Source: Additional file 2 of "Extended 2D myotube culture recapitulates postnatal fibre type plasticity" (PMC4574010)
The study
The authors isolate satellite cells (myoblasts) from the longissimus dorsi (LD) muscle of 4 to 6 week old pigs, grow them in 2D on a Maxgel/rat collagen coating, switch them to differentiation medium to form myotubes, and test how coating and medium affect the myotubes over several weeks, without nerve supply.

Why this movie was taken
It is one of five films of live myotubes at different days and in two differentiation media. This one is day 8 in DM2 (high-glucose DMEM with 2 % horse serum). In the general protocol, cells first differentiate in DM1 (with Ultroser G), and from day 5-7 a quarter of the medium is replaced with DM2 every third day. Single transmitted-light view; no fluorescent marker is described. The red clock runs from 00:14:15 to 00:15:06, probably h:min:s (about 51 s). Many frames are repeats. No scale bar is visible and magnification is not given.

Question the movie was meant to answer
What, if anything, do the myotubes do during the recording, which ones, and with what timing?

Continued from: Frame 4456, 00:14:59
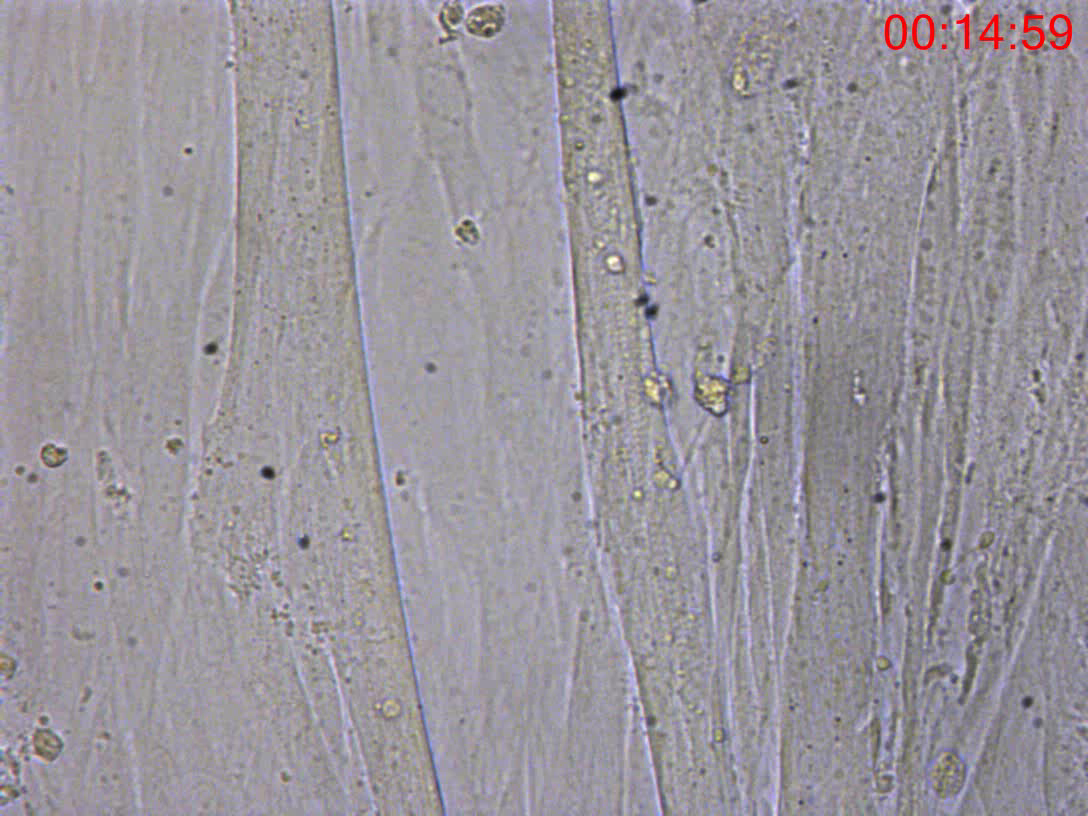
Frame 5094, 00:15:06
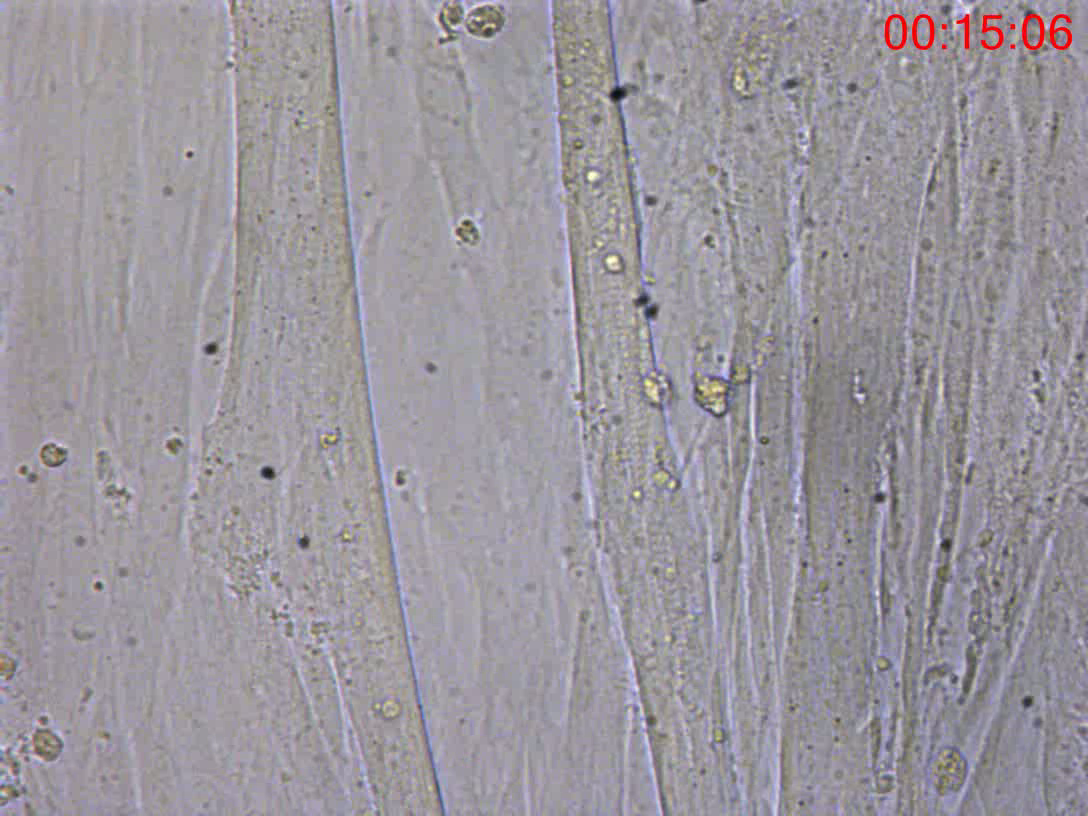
The cross-banded middle myotube goes on beating to the end, with six more twitches between 00:15:00 and 00:15:05, 0.8 to 1.2 seconds apart. Each time its upper droplets and attached edge body shift down the tube and toward the dense sheet by the usual distance and return, while the neighbouring loose body holds still. The tube is at rest at 00:15:06.

The broad tube shifts toward the middle tube with every beat, and the nearest strands of the dense sheet slide slightly in step. Coupling is therefore well supported, while contraction of the broad tube's visible part is not shown.

Over the 51 seconds, the middle myotube makes about fifty twitches without a nerve, about one a second, with no pause and no loss of size. The gaps vary by roughly a tenth of a second and lengthen by a little under a tenth from the first half to the second. This fits a membrane that repeatedly reaches threshold on its own or is triggered by a tube coupled to it. The ordered banding and full final relaxation show no lasting damage.

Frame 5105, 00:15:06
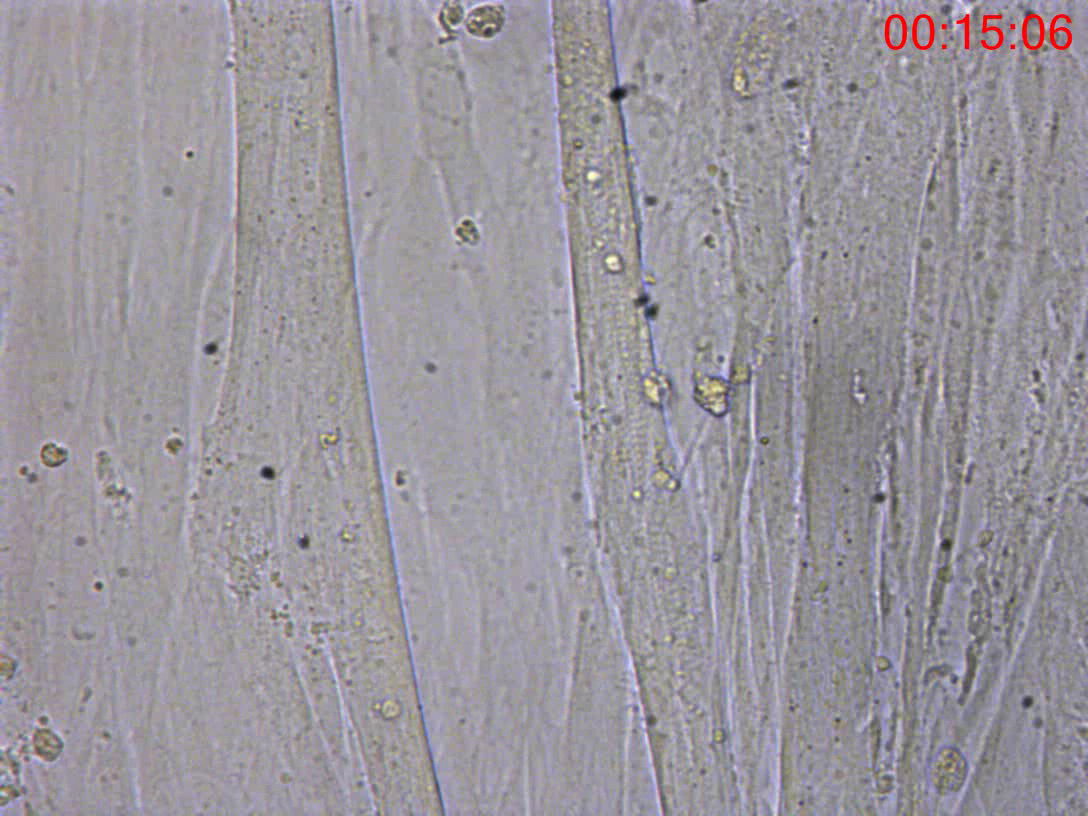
The cross-banded middle myotube is at rest as the recording ends: its droplets and attached edge body keep their relaxed positions, and neither the broad tube nor the dense sheet moves. Slightly clearer banding around the edge body comes with a small focus change, so it says nothing about sarcomere length. With the clock still at 00:15:06, this stillness is far shorter than the rest between two beats, and cannot show that firing has stopped. Probably calcium is back in the sarcoplasmic reticulum and the membrane is drifting toward its next threshold.

The tube runs out of view at both ends, and the broad tube and the nearest strands of the dense sheet moved with its beats, so the pacing may arise in its own membrane, beyond the field, or in a coupled neighbour. Voltage or calcium imaging along the tubes would separate these.

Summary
These cultured pig myotubes are fused satellite-cell descendants. One of them, the cross-banded middle tube, turns its contractile machinery on and off without a nerve, steadily and throughout the recording: fifty twitches in 51 seconds, on average 1.02 seconds apart (range about 0.8 to 1.2), with no pause. The gaps average 0.97 seconds in the first half and 1.06 in the second, while twitch size does not change.

In each beat, its upper droplets slip down the tube within about 0.2 seconds and return about a third of a second after the peak, while loose bodies beside it stay put. The upper stretch shortens by about 3%, the part below the edge body by about 1%. Probably, action potentials release calcium from the sarcoplasmic reticulum, myosin shortens the sarcomeres, and SERCA clears the calcium before the next beat. The broad granular tube shifts toward the middle tube in every beat, and the nearest strands of the dense sheet slide slightly in step.

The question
The movie answers this largely. The middle myotube twitches without a nerve at about one beat a second: compare its resting droplets at 00:14:15 and 00:15:06 with their shifted positions at 00:14:39 and 00:14:48. It relaxes fully between beats, through the focus changes between about 00:14:22 and 00:14:42. The broad tube and the nearest dense-sheet strands move with it every time, starting within about a tenth of a second, but the visible broad tube does not shorten, so these neighbours are coupled to the beat without being shown to contract. The trigger is not visible. One day-8 film cannot show whether DM2 causes this activity; the study's day-4 film in DM1 also shows rhythmically moving tubes, so DM2 is not required for it.

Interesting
1. The broad tube moves with the middle tube in all fifty beats, while a body between them stays still. Its upper contents move up as the middle tube's droplets move down, and its outward bow flattens slightly, which fits lengthwise tension more than sideways dragging. The two may be electrically or mechanically joined beyond the view. In other cultures, rat myotubes were found to be electrically interconnected (PMC5095645) and mouse myotubes came to fire in synchrony (PMC6190753). The movement is sure, its cause is not. In the day-4 film two regions of muscle in one field move at clearly different rates, so shared timing is not automatic. Imaging calcium in both tubes, then cutting or locally silencing the middle one, would test this.

2. The rhythm is steady but not clock-like, and slows by a little under a tenth while twitch size holds. That suggests a slow change in how fast the membrane reaches threshold rather than failing calcium release or fatigue. The timing is well supported, the mechanism is a guess. Longer recordings with voltage measurement, tetrodotoxin, potassium-channel blockers and controlled temperature would test it.

3. Lengthwise shortening is clearest above the edge body, while material below it rises only slightly, together with the neighbouring dense-sheet strands. Contraction strength, stiffness or anchorage may vary along the tube, and its lower part may be attached to those strands. I am fairly sure of the pattern, but not of the cause. Tracking sarcomere lengths and calcium along the whole tube, with staining for adhesions afterward, would test this.

